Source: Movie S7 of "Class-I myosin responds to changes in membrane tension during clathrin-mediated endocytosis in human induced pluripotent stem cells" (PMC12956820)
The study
The authors use genome-edited stem cells with fluorescent tags on endogenous proteins, film endocytic sites live at the plasma membrane, and test what the class-I myosin Myo1E does there when membrane tension is altered.

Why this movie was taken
It is the strongest hypotonic condition in an osmotic shock series (300, 225, 150 and 75 mOsm). Hypotonic solution was added to bring the medium to 75 mOsm, swelling the cells to raise membrane tension; imaging began about 10 s later. Cells are wild type apart from the tags. TIRF microscopy, one focal plane, 1 frame per second for 5 min, played at 10 frames per second. Four panels, left to right: AP2-RFP (endocytic coat marker; magenta in merge), Dnm2-GFP (dynamin2, scission factor; green), Myo1E-JF635 (HaloTag-labelled; cyan), merge. Single channels are greyscale. Clock at top left of merge. The caption gives the scale bar as 5 µm, but the printed label appears to read 1 µm, so scale is uncertain.

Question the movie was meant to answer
How are Myo1E, AP2 and Dnm2 distributed at the membrane in 75 mOsm medium, and does this change over time?

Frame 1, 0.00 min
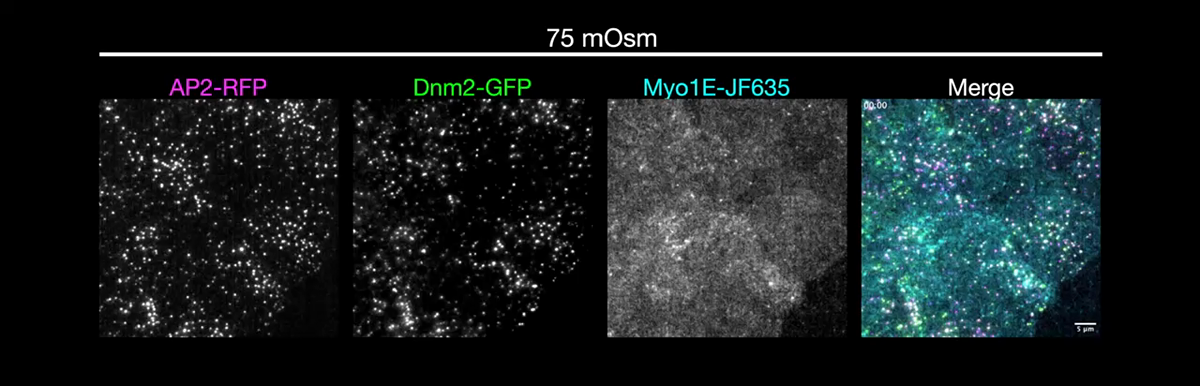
These stem cells are taking up membrane through clathrin-coated pits on their lower surface just after a severe hypotonic shock. AP2 binds the membrane and cargo and recruits clathrin. As the coat bends inward, dynamin2 accumulates and finally cuts the neck. In other work, branched actin assembles around many mammalian pits, and Myo1E, a motor that binds both membrane lipids and actin, arrives late with dynamin. Water entering at 75 mOsm should swell the cells and raise membrane tension, making the membrane harder to bend; tension itself is not measured here. The experiment asks whether Myo1E redistributes under that load, perhaps to help actin force against the membrane.

About 10 s after the shock, the coat machinery is still in place: AP2 forms many discrete sites, unevenly clustered, and many also carry Dnm2. AP2-rich sites with little Dnm2, notably in one cluster in the upper cell area, are probably younger or stalled; one frame cannot tell which. Myo1E is mostly a diffuse haze over the membrane, ending at the cell margin, with a few brighter patches and puncta, some beside coated sites. Closer membrane contact could also brighten such patches in TIRF. So most pits show no distinct Myo1E focus yet.

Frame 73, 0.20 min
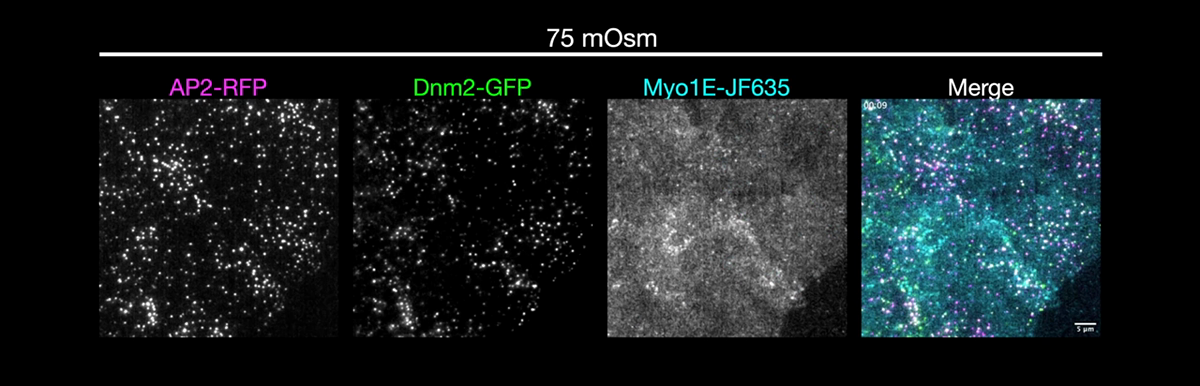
Myo1E is beginning to concentrate in particular membrane regions within the first 9 s of imaging, about 20 s after the shock, while the coats stay largely in place. Its haze has become more uneven: an existing patch has sharpened into a loose ring of puncta, and an arching band now stands out, running toward bright spots near the free cell margin. Some of this signal lies among AP2 and Dnm2 sites, but much does not coincide with a pit, so this looks more like regional enrichment than recruitment to every coat. Myo1E may be binding cortical actin or membrane there as the cell swells; membrane settling closer to the glass could also contribute.

Most AP2 sites persist, as expected over a time shorter than a typical pit's lifetime, so stalling cannot yet be judged. Dnm2 looks somewhat weaker relative to AP2, especially in the upper cluster, through reduced recruitment or perhaps bleaching.

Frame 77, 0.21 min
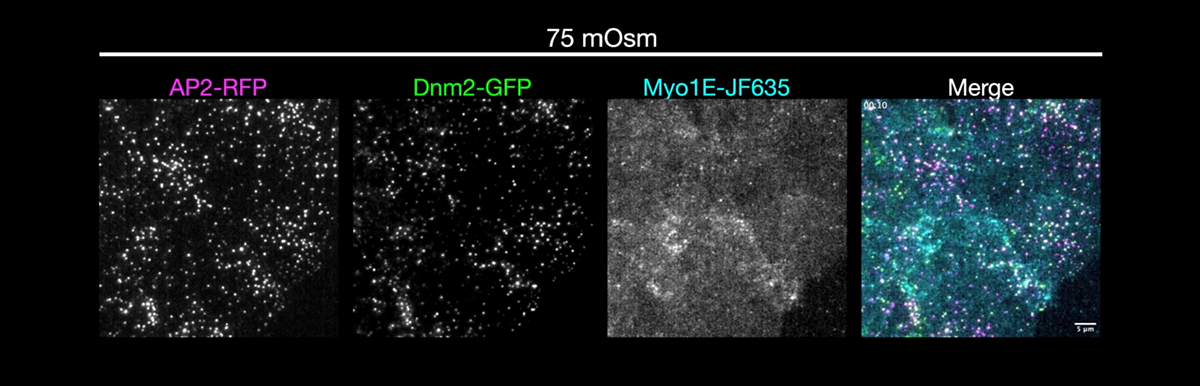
Only one second has passed, about 20 s after the shock, and the cells have not clearly moved to a new state. Myo1E still occupies the same membrane regions: the ring of puncta, the arch, and the bright spots near the free margin all persist. That makes these regions more likely to be Myo1E held locally, probably on cortical actin or membrane, than chance noise in the haze. The fixed, isolated puncta are weaker evidence, because similar ones sit on the bare glass beyond the margin, so some are probably dye stuck to the coverslip.

Between these foci the haze looks slightly dimmer, and the limb of the arch leading toward the margin is fainter and more broken. Myo1E may be exchanging quickly there, or the membrane may have shifted within the TIRF field, but a one-second difference could also be flicker, so neither is established.

AP2 and Dnm2 sites are essentially unchanged, as expected when pits typically take tens of seconds to mature. This interval cannot show whether tension is slowing them.

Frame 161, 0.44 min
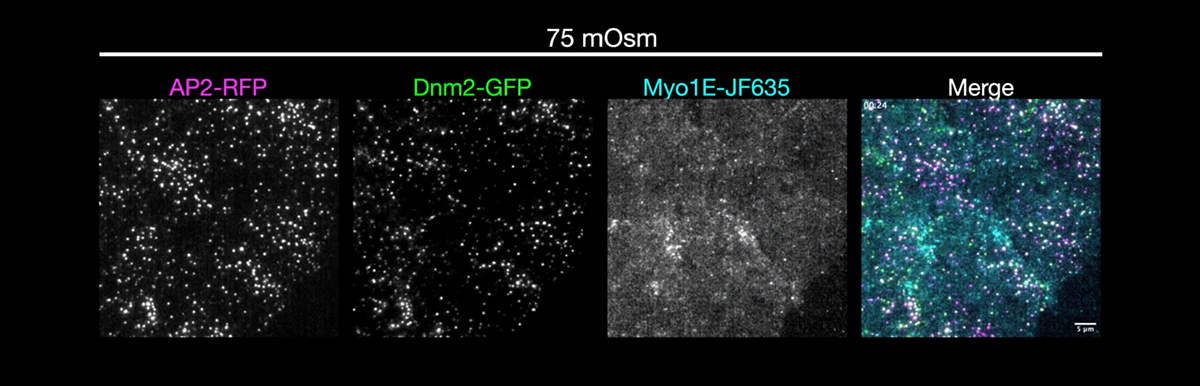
Myo1E is redistributing within its enriched regions over about 14 s, while the coats beneath it hold their places. The diffuse arch has thinned, and Myo1E has gathered into a compact patch on the limb nearer the free margin, which formed within the first several seconds and has lasted since. The ring of puncta has narrowed into an irregular streak, and the bright spots at the margin have gradually faded. Myo1E is probably exchanging between membrane and cortical actin that is itself reorganising as the cell swells, although shifting membrane–glass contact could contribute.

Both patches lie largely beside or between coated sites, and the dense upper AP2 cluster still lacks a matching Myo1E enrichment, so the regional reading holds: no general recruitment to pits yet.

Most AP2 sites persist, and many still carry Dnm2. The upper cluster remains relatively Dnm2-poor, which would fit slowed maturation, but some 24 s of imaging is too short to call those pits stalled.

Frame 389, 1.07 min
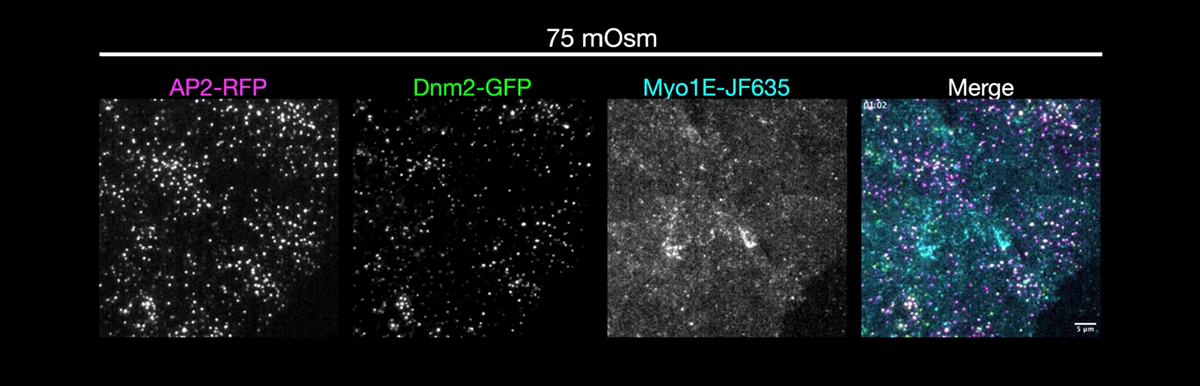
Myo1E is condensing into a few persistent domains. Over these 38 s, puncta first filled the arch between the two existing patches. The arch then thinned to a fine broken strand, while Myo1E on the limb nearer the free margin packed into a smaller, brighter patch with a hooked edge. The opposite patch kept its place but changed shape from moment to moment, and a fainter enrichment appeared near the top of the field. Such restless texture in a stable location would fit Myo1E binding a cortical actin network that is remodelling under the swelling membrane, though actin is not labelled and changing contact with the glass remains possible.

Most AP2 sites, including the dense upper cluster, lie where they were, with no matching Myo1E domain. Many therefore may be long-lived, as slowed internalisation would predict, but individual pits would have to be tracked. Dnm2 has dimmed relative to AP2 across the cells, through weaker recruitment or bleaching.

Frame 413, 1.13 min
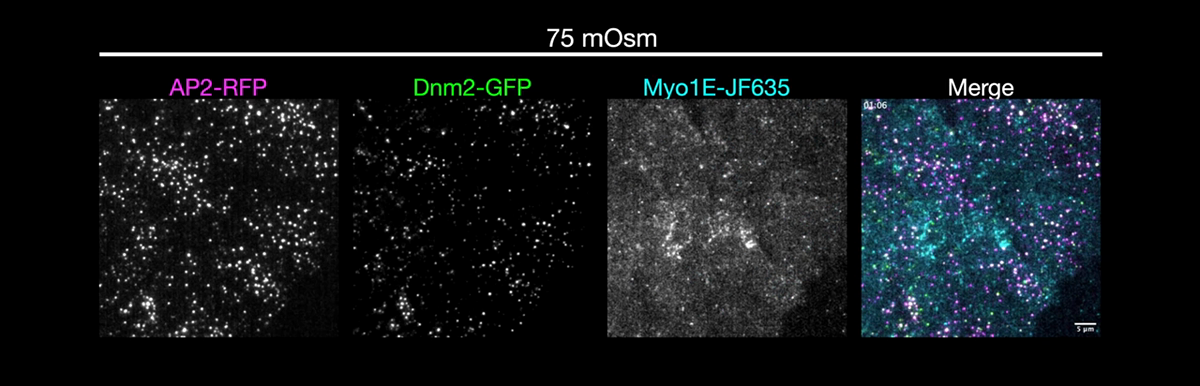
Myo1E is redistributing within its domain over about 4 s, far faster than the coats nearby are changing. The elongated patch on the limb nearer the free margin lost most of its upper part, leaving a compact focus at its lower end, while the arch between the two patches refilled with puncta and diffuse signal. The opposite patch loosened into a longer, dimmer streak, and the enrichment near the top of the field faded. My earlier reading of steady condensation was therefore too one-way: Myo1E spreads and gathers repeatedly within the same area.

This would fit brief binding to membrane and remodelling cortical actin, though whether Myo1E slides sideways or exchanges with cytoplasm is unresolved. Neighbouring regions changed in opposite directions, which argues against a field-wide focus shift, but local membrane–glass contact could still contribute.

The remaining compact focus abuts a site carrying both AP2 and Dnm2, yet most coats, including the upper cluster, hold their places without matching Myo1E.

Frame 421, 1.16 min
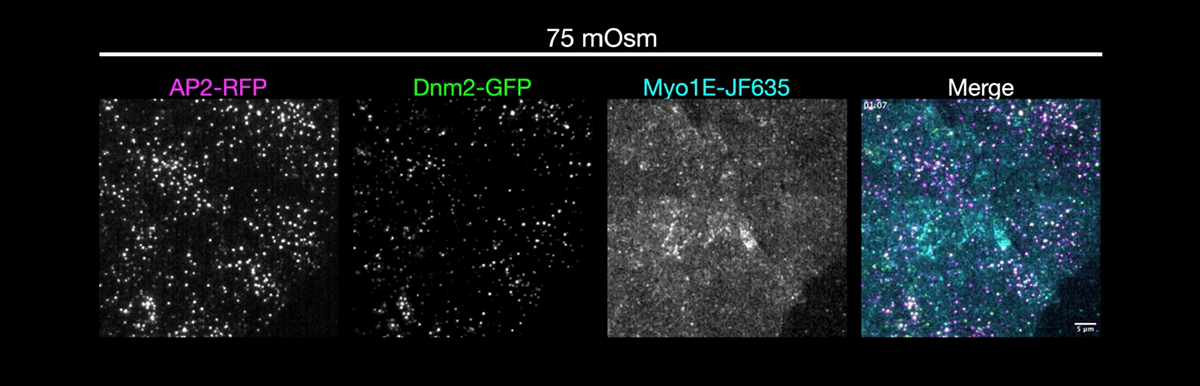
Over about one second, Myo1E spreads back out within the patch nearest the free margin. The compact focus at the patch's lower end has extended upward into a filled wedge, recovering much of the area it had recently lost, so the repeated spreading and gathering continues there. The change is fast enough for Myo1E binding and unbinding from membrane or cortical actin that persists, but a small local shift in membrane–glass contact could produce it too. The wedge ends sharply against a thin dark line, perhaps a cell–cell border or a fold, which would confine it on that side.

The opposite patch and the arch keep their places but look softer, and the haze brightened across the cells in the same step. That field-wide rise could be flicker in focus or illumination, so it is not evidence of new Myo1E recruitment.

AP2 and Dnm2 sites are essentially unchanged, including the pit touching the wedge's lower end, so the coats do not follow these Myo1E fluctuations.

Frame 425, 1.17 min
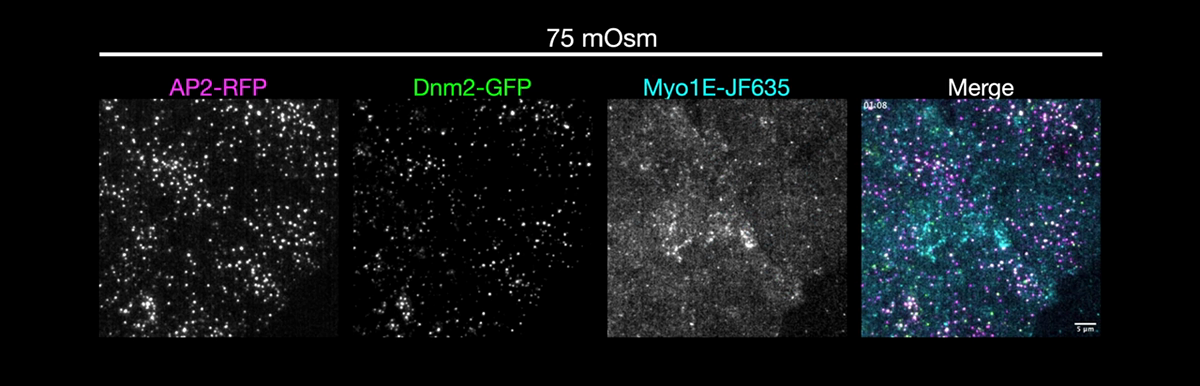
Myo1E keeps fluctuating within its existing domains. Over this one second the filled wedge narrows and breaks into granular signal, keeping its brightest end beside the AP2- and Dnm2-positive site, while the opposite patch and the arch resolve into more distinct puncta. The haze between them drops back, so the field-wide rise in the last step was indeed probably flicker, and some of the apparent sharpening may be too. What persists is the location of the domains, which would fit Myo1E turning over quickly on a longer-lived patch of cortical actin or membrane, though actin is not labelled.

The thin dark line beside the wedge is now much less distinct, so my suggestion that a border confines Myo1E there is weaker; a brief fold or local lift of the membrane off the glass is at least as likely.

AP2 and Dnm2 sites hold their places, and the upper AP2 cluster still has no matching Myo1E domain.

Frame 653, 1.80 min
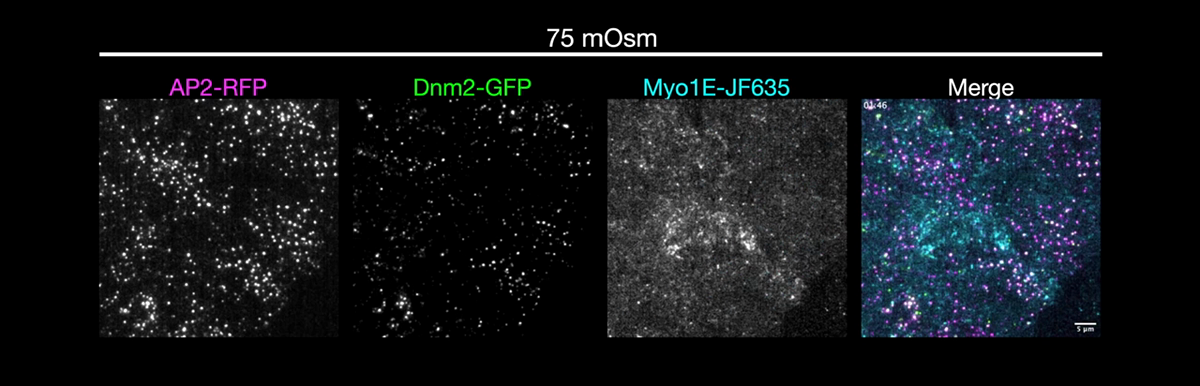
Myo1E is spreading from two compact patches into a more continuous, arch-shaped domain over these 38 s. The patch farther from the free margin first gathered into a tight focus, then extended a curved strand up toward the arch. The arch has since filled with fine puncta, while both end patches are less dominant. Faint Myo1E texture has also grown in the upper cell area, and signal near the free margin has partly returned. Myo1E is probably tracking a cortical actin network that is being rebuilt around a stable base, though local membrane–glass contact could shape the same pattern.

The dark line beside the wedge has faded and returned in the same place, so a border or standing membrane lift now seems likelier than the brief fold I suggested.

Most AP2 sites, including the upper cluster, keep their pattern for longer than many pits need to internalise, which favours slowed turnover, though individual replacements could be missed. Dnm2 is dimmer again; weaker recruitment and bleaching remain inseparable.

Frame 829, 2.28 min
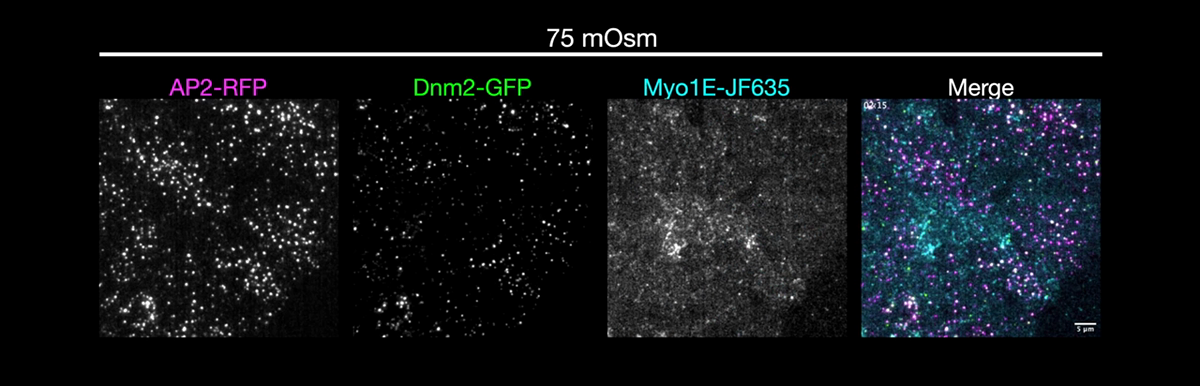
Myo1E has drawn back from the filled arch and become concentrated unevenly at its two ends, so the broad spread I described last was another temporary phase. Over about 29 s, the puncta along the arch thin to a faint mesh. The patch farther from the free margin resolves within roughly the first 15 s into a compact focus with a narrow, slightly curved strand above it. Both persist, though the strand's reach into the arch varies. The opposite patch shrinks to a small focus and then dims, and signal near the free margin weakens again.

A strand lasting many seconds would fit Myo1E decorating a cortical actin bundle or dense network edge. Actin is unlabelled, however, and a membrane ridge close to the glass could look similar.

Most AP2 sites, including the upper cluster, keep their arrangement without forming a matching strand or focus, so Myo1E still reorganises largely independently of the coats. Dnm2 shows no clear further decline, so its earlier dimming does not continue noticeably here.

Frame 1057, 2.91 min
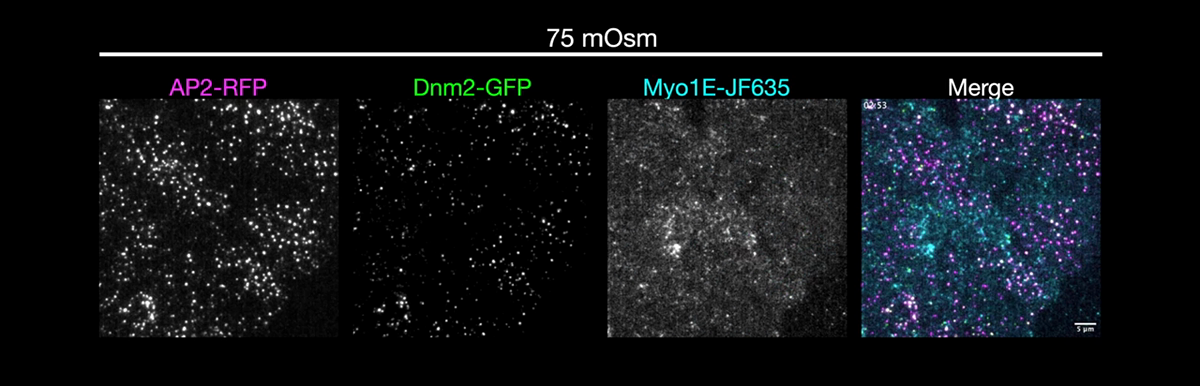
Myo1E keeps one long-lived base while the domain around it reorganises again. Over these 38 s the compact focus farther from the free margin stays bright and in place. The strand above it leans and lengthens around the middle of the interval, then shortens. The arch fills with a fine, partly fibrous mesh over the first 20 s and thins again, while the opposite patch extends briefly along it and then breaks into dimmer puncta. This would fit Myo1E on cortical actin that remodels around a stable anchor, although actin is unlabelled and changing membrane–glass contact remains possible.

At the opposite patch, a pair of Dnm2 puncta shows little AP2 throughout the interval, so Dnm2 there may be sitting on actin-rich membrane rather than finishing a pit. The coated site I described earlier lies beside this pair. It still carries AP2 and Dnm2, but its AP2 is now less than half of what it was at about one minute, and the Myo1E over it drops as the patch breaks up. That coat is slowly being lost or remodelled.

Elsewhere, most AP2 sites, including the upper cluster, hold their pattern without matching Myo1E, which still favours slow turnover.

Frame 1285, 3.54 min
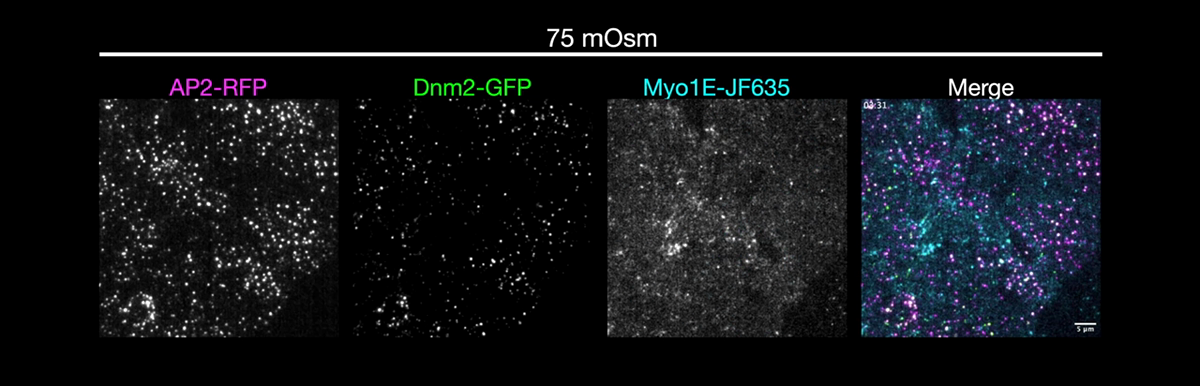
Myo1E now favours one side of its domain: the focus farther from the free margin persists, while the opposite patch thins to scattered puncta and the arch between them fades. Over these 38 s the strand above the focus leans and splits, and by the end it is a pair of fine, nearly straight streaks pointing up toward the arch. Such streaks would fit Myo1E on cortical actin bundles that rearrange around a stable anchor, though actin is unlabelled. Beside the weakening patch, the dark line has widened, so the membrane may be lifting off the glass there, which could account for some of the lost signal.

Of the AP2-poor Dnm2 pair, one punctum loses its Dnm2 after about 20 s while Myo1E remains, so Myo1E there does not depend on dynamin staying; the other keeps its Dnm2. The fading coat next to them also loses its Dnm2, leaving some AP2 behind.

A Myo1E punctum at the lower edge of the upper AP2 cluster is brightening on top of a coat that carries both AP2 and Dnm2, within about 0.2 µm of it. This is the clearest sign so far of Myo1E joining a coated pit. Most AP2 sites still hold their pattern without matching Myo1E.

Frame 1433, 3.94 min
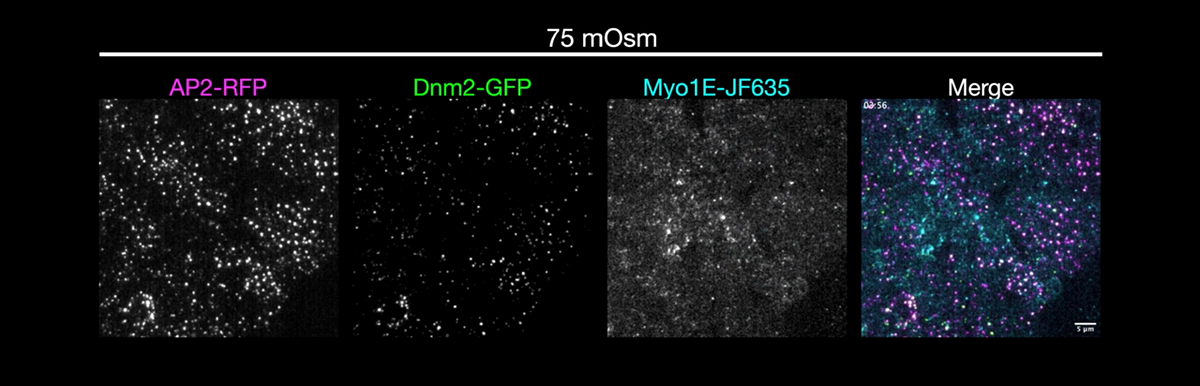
Myo1E is regaining contrast on the side of its domain it had seemed to leave, so the one-sided state I described was temporary. The focus where the arch meets the fading opposite patch, already there at low contrast, brightens slightly and holds its place on AP2-free membrane, and by the end a short chain of puncta runs down from it. Across the domain, the long-lived base keeps its place but loosens, and the paired streaks above it shorten and dim. Myo1E is probably following cortical actin that is dismantled in one spot and rebuilt in another.

At the free margin, Myo1E gathers again over the last 10 s or so into a rounded, faintly rimmed patch with few AP2 sites. This could be a small bleb or protrusion touching the glass, with Myo1E on its membrane or new cortex; contact alone could also reveal it.

At the lower edge of the upper AP2 cluster, Myo1E keeps building on one coated site. The coat's AP2 is largely steady, and its Dnm2 dips and then returns. This fits a long-lived pit collecting Myo1E late in its life, although scission has not been seen. Most other coats there and elsewhere hold their pattern without matching Myo1E.

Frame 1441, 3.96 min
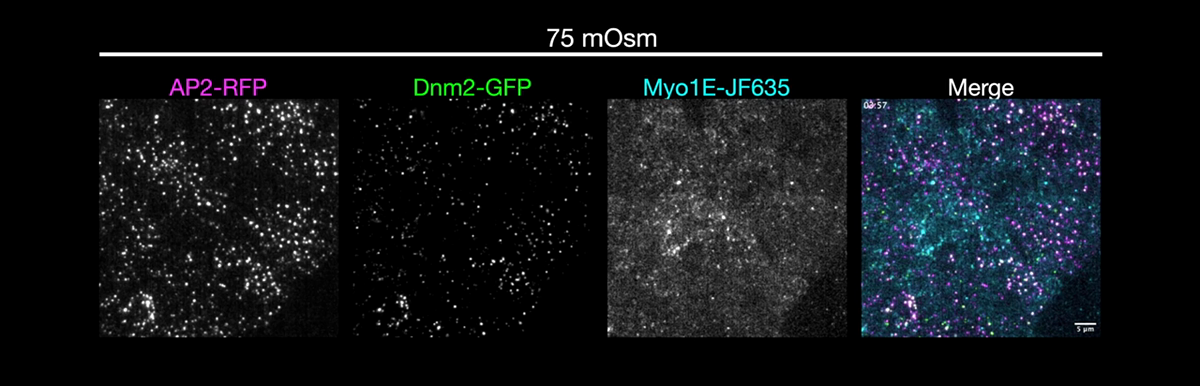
Myo1E holds the same domains over this one second, so the rebuilding has not visibly moved on. The focus where the arch meets the opposite patch is smaller and dimmer but in place, the short chain of puncta still runs down from it, and the long-lived base looks more granular. Their persistence would fit Myo1E molecules exchanging within seconds on a slower scaffold, probably cortical actin.

Diffuse Myo1E signal rises across the cells in the same step and the dark line beside the domain becomes less distinct. As in the similar rise around 1.16 min, this is more likely focus or illumination flicker than recruitment, and it could also explain much of the softening.

At the free margin, the rounded Myo1E patch keeps a faint rim but stands out less, so whether it is a bleb remains open. The Myo1E punctum by the upper AP2 cluster stays, and AP2 and Dnm2 sites are essentially unchanged.

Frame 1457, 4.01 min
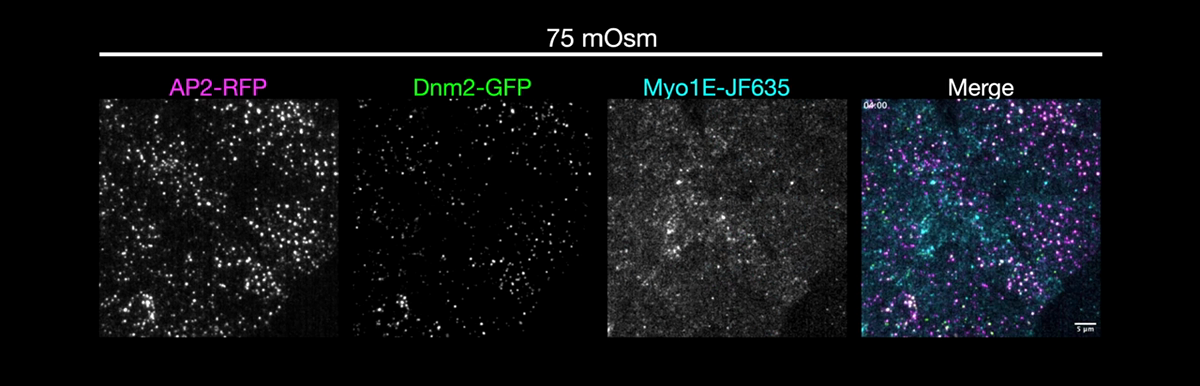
Myo1E is shifting within its domain again over about 3 s. The long-lived base thins to a smaller, granular focus, while signal gathers into an elongated streak just above it, so the streak is now at least as bright as the base. On the other side, the focus where the arch meets the opposite patch regains contrast, but the chain of puncta below it and the limb beyond fade. This would fit Myo1E exchanging on cortical actin that persists in outline, though actin is unlabelled and the local differences are small.

The diffuse signal drops back, so the last field-wide rise was indeed probably flicker. As it falls, the rounded margin patch and its rim briefly become clear again and then weaken, so its shape was not lost; bleb or contact remains unresolved.

At the coated site by the upper cluster, Myo1E is still brightening while AP2 has begun to weaken and Dnm2 remains, the order expected of a pit nearing internalisation. Other AP2 and Dnm2 sites stay essentially fixed and do not follow Myo1E's fluctuations in the domain.

